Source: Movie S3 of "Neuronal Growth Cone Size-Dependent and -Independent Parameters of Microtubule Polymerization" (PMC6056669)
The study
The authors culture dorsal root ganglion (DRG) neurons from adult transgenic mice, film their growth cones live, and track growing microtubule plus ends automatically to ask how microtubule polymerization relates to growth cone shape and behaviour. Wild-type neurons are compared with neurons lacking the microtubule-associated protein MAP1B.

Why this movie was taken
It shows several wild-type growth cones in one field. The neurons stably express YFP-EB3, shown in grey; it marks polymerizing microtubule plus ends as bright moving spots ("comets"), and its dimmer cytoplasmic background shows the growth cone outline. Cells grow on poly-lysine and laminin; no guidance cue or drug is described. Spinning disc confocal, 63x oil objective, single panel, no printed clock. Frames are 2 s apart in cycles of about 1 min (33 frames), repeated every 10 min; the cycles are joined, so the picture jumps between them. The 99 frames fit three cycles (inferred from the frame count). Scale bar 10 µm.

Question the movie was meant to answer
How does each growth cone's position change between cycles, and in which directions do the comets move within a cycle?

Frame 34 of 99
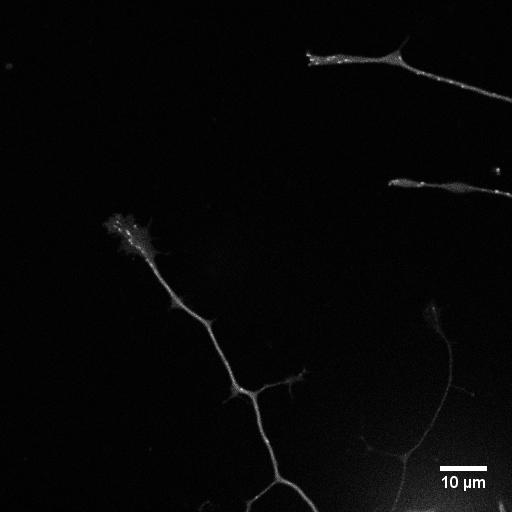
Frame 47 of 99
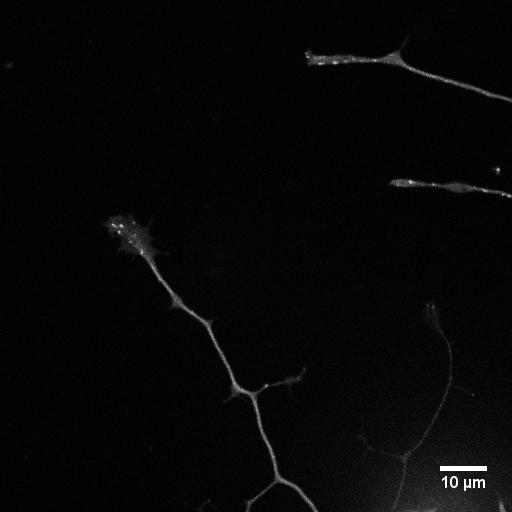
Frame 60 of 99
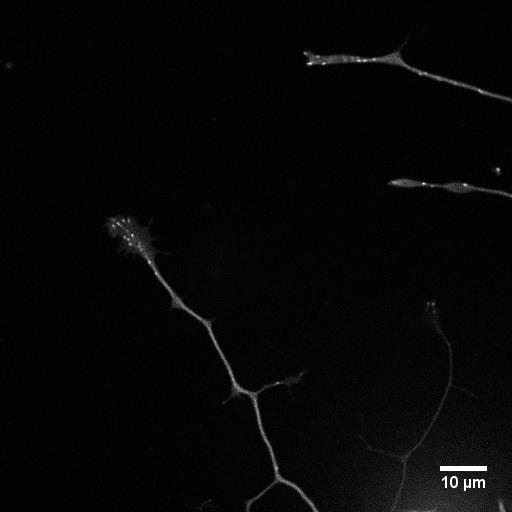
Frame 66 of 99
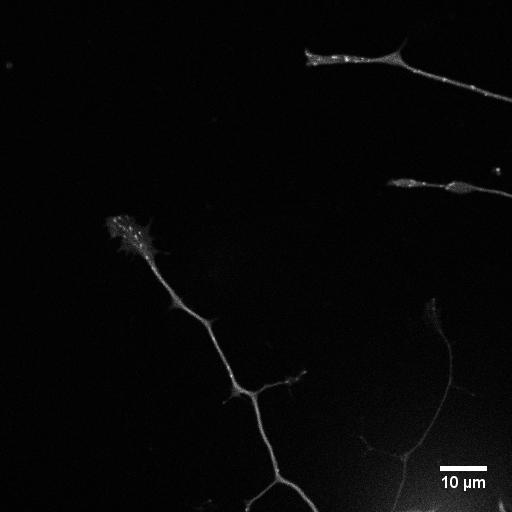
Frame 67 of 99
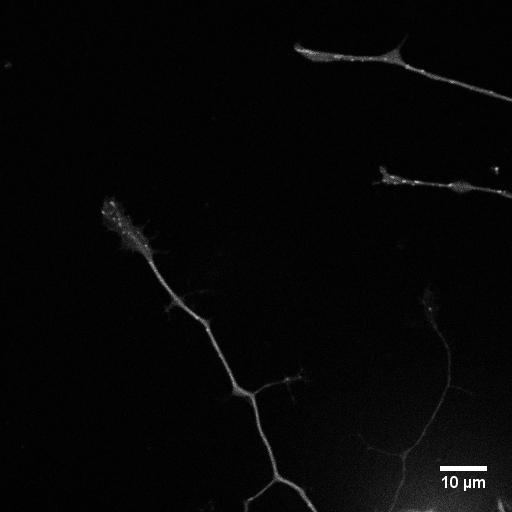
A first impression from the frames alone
Rare backward-growing plus ends make long, fairly slow, uninterrupted runs. Seen: one comet behind the side branch moves away from the tip for most of cycle 2 (over 6 µm in about 50 s, 0.10-0.14 µm/s). Behind the wedge, a backward run is seen twice in line during cycle 3, probably the same end. Comets in the growth cones come and go much faster. Established: adult DRG axons contain only a small minority of such ends. Inference: minority-polarity microtubules may have fewer catastrophes or a different set of end-binding or lattice partners, so they may be a distinct population and not random errors. They could also grow backward from the branch region, which would make branches a source of reversed polarity. A slowly carried particle remains possible, and long tracks are easier to notice.

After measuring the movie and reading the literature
Backward-growing microtubule ends behave like forward ones
A few microtubule ends in these mouse nerve fibres do grow back toward the cell body, two of eight for most of a minute, but this one movie shows no detectable difference from the 44 forward-growing ends in the same fibres, and similar behaviour has been published in fish sensory axons.

Axonal microtubules mostly point their growing ends toward the tip. The first reader saw a few growing the other way and proposed that they grow slowly and persistently, perhaps as a distinct population. What cannot be tested here comes first: there is no tubulin label, no MAP1B-null movie, and each cycle lasts about a minute, so mechanism and true lifetimes stay open.

The two named runs are real. Kymographs along each shaft show one comet behind the side branch travelling 6.4 µm toward the soma in 56 s, and one behind the wedge-shaped cone covering 9.4 µm across cycle 3. Both beat two shuffled nulls, and drift is negligible. The second crosses an oncoming comet and fades for several frames, so its continuity is inferred. In all there are eight backward candidates against 44 forward tracks. Seven pass a lenient null and five lie in kymographs that pass a strict one.

The contrast is not there. The proper comparison is forward comets in the same shafts. Backward median speed is 0.132 µm/s and forward 0.096, not significantly different; the long runs are faster than about two thirds of forward comets. Two of 8 backward and 7 of 44 forward comets last 50 s or more. Matching by shaft and cycle still shows no difference, and with censoring the median is 20 s backward and 36 s forward. Two measurements lean the other way: the longest displacement is backward, and among comets present at cycle start 2 of 3 backward but 3 of 17 forward last at least 56 s. A twofold difference either way is not excluded.

The spots look like growing ends: the trailing side is brighter in 8 of 8 backward and 34 of 44 forward tracks. Origin at branches cannot be judged, because both long runs are under way when imaging starts.

The source paper cites this movie for rare retrograde comets and plots their share in growth cones; none of its six main figures or the supplementary pages viewed splits speed or lifetime by direction. In zebrafish sensory axons, retrograde comets match anterograde ones in speed and distance (PMC5397401). In adult DRG axons, rare retrograde comets move at 0.11 against 0.09 µm/s (PMC12876149). In fly axons, reverse microtubules near the tip suffer more catastrophes (PMC9550224), the opposite of the proposal.

Verdict: real backward comets whose behaviour is, as far as 8 events can show, ordinary and already known. The impression probably came from noticing long tracks and comparing them with growth-cone comets.

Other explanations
1. Distinct catastrophe-resistant reverse population (first reader). For: longest displacement (9.4 µm) is backward; 2 of 3 against 3 of 17 among comets present at cycle start. Against: 2 of 8 against 7 of 44 overall, no difference in speed, duration or end rate; published reverse growth is equal (PMC5397401) or shorter (PMC9550224). About 0.07.
2. Motor-carried particle. For: no tubulin label. Against: trailing-side asymmetry in 8 of 8, forward-like brightness, about 0.1 µm/s. About 0.05.
3. Short microtubule carried backward or array flow. For: PMC9635824 reports array flow (abstract opening only). Against: forward comets move oppositely in the same shaft at the same time. About 0.03.
4. Start at a branch: a question of origin, compatible with the best explanation. Both long runs are already under way when their cycle opens; run 1 is first seen about 9 µm behind the side branch and ends near the next proximal branch. Cannot tell.
5. Second axon of opposite orientation: could apply to the 3 candidates in the second shaft, which appears split at the image edge. Not excluded there.

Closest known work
NEAREST: PMC5397401 (opened): EB3-GFP in zebrafish sensory axons; 4-6% retrograde comets, overall with equivalent speeds and distances to anterograde ones (retrograde means 7.8 and 8.3 µm), and the explicit conclusion that misoriented microtubules polymerize similarly. In Clstn-1 mutants the retrograde comets arise mostly near growth cones and branch points. Same: comparison, result, branch idea. Differs: fish embryo in vivo. Left as new: only the same comparison in one field of cultured adult mouse DRG shafts.
PMC12876149 (opened): adult DRG neurons in culture, 98% anterograde, rare retrograde comets at 0.11±0.03 against 0.09±0.03 µm/s anterograde. Same cell type and similar speeds; lower retrograde share than the 10-15% here; passages read give no run duration.
PMC9550224 (opened): Drosophila axons; minus-end-out microtubules have a higher catastrophe rate near the tip and shorter growth, similar velocity. Opposite to the proposed interpretation.
PMC4947180 (opened): augmin depletion increases retrograde axonal comets in hippocampal neurons.
PMC11850000 (opened): DRG axon asymmetry; my search words returned nothing usable.
PMC9635824 (not opened; abstract opening): retrograde flow of microtubule arrays.

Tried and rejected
Automatic bidirectional tracker: found both long runs but cut run 2 at the crossing, so hand-seeded endpoints refined on the intensity ridge were used; hand seeding is a possible bias. Two shuffle nulls disagree on weak runs; both are reported. Matching by shaft and cycle did not reveal a hidden difference. Drift and splicing rejected as causes. Apparent diverging comet pair in the second shaft, cycle 3: overlapping spots, shared nucleation not established. Faint shaft not analysed. The scale-bar reading in a check and an indexing error in a check were corrected in a check.

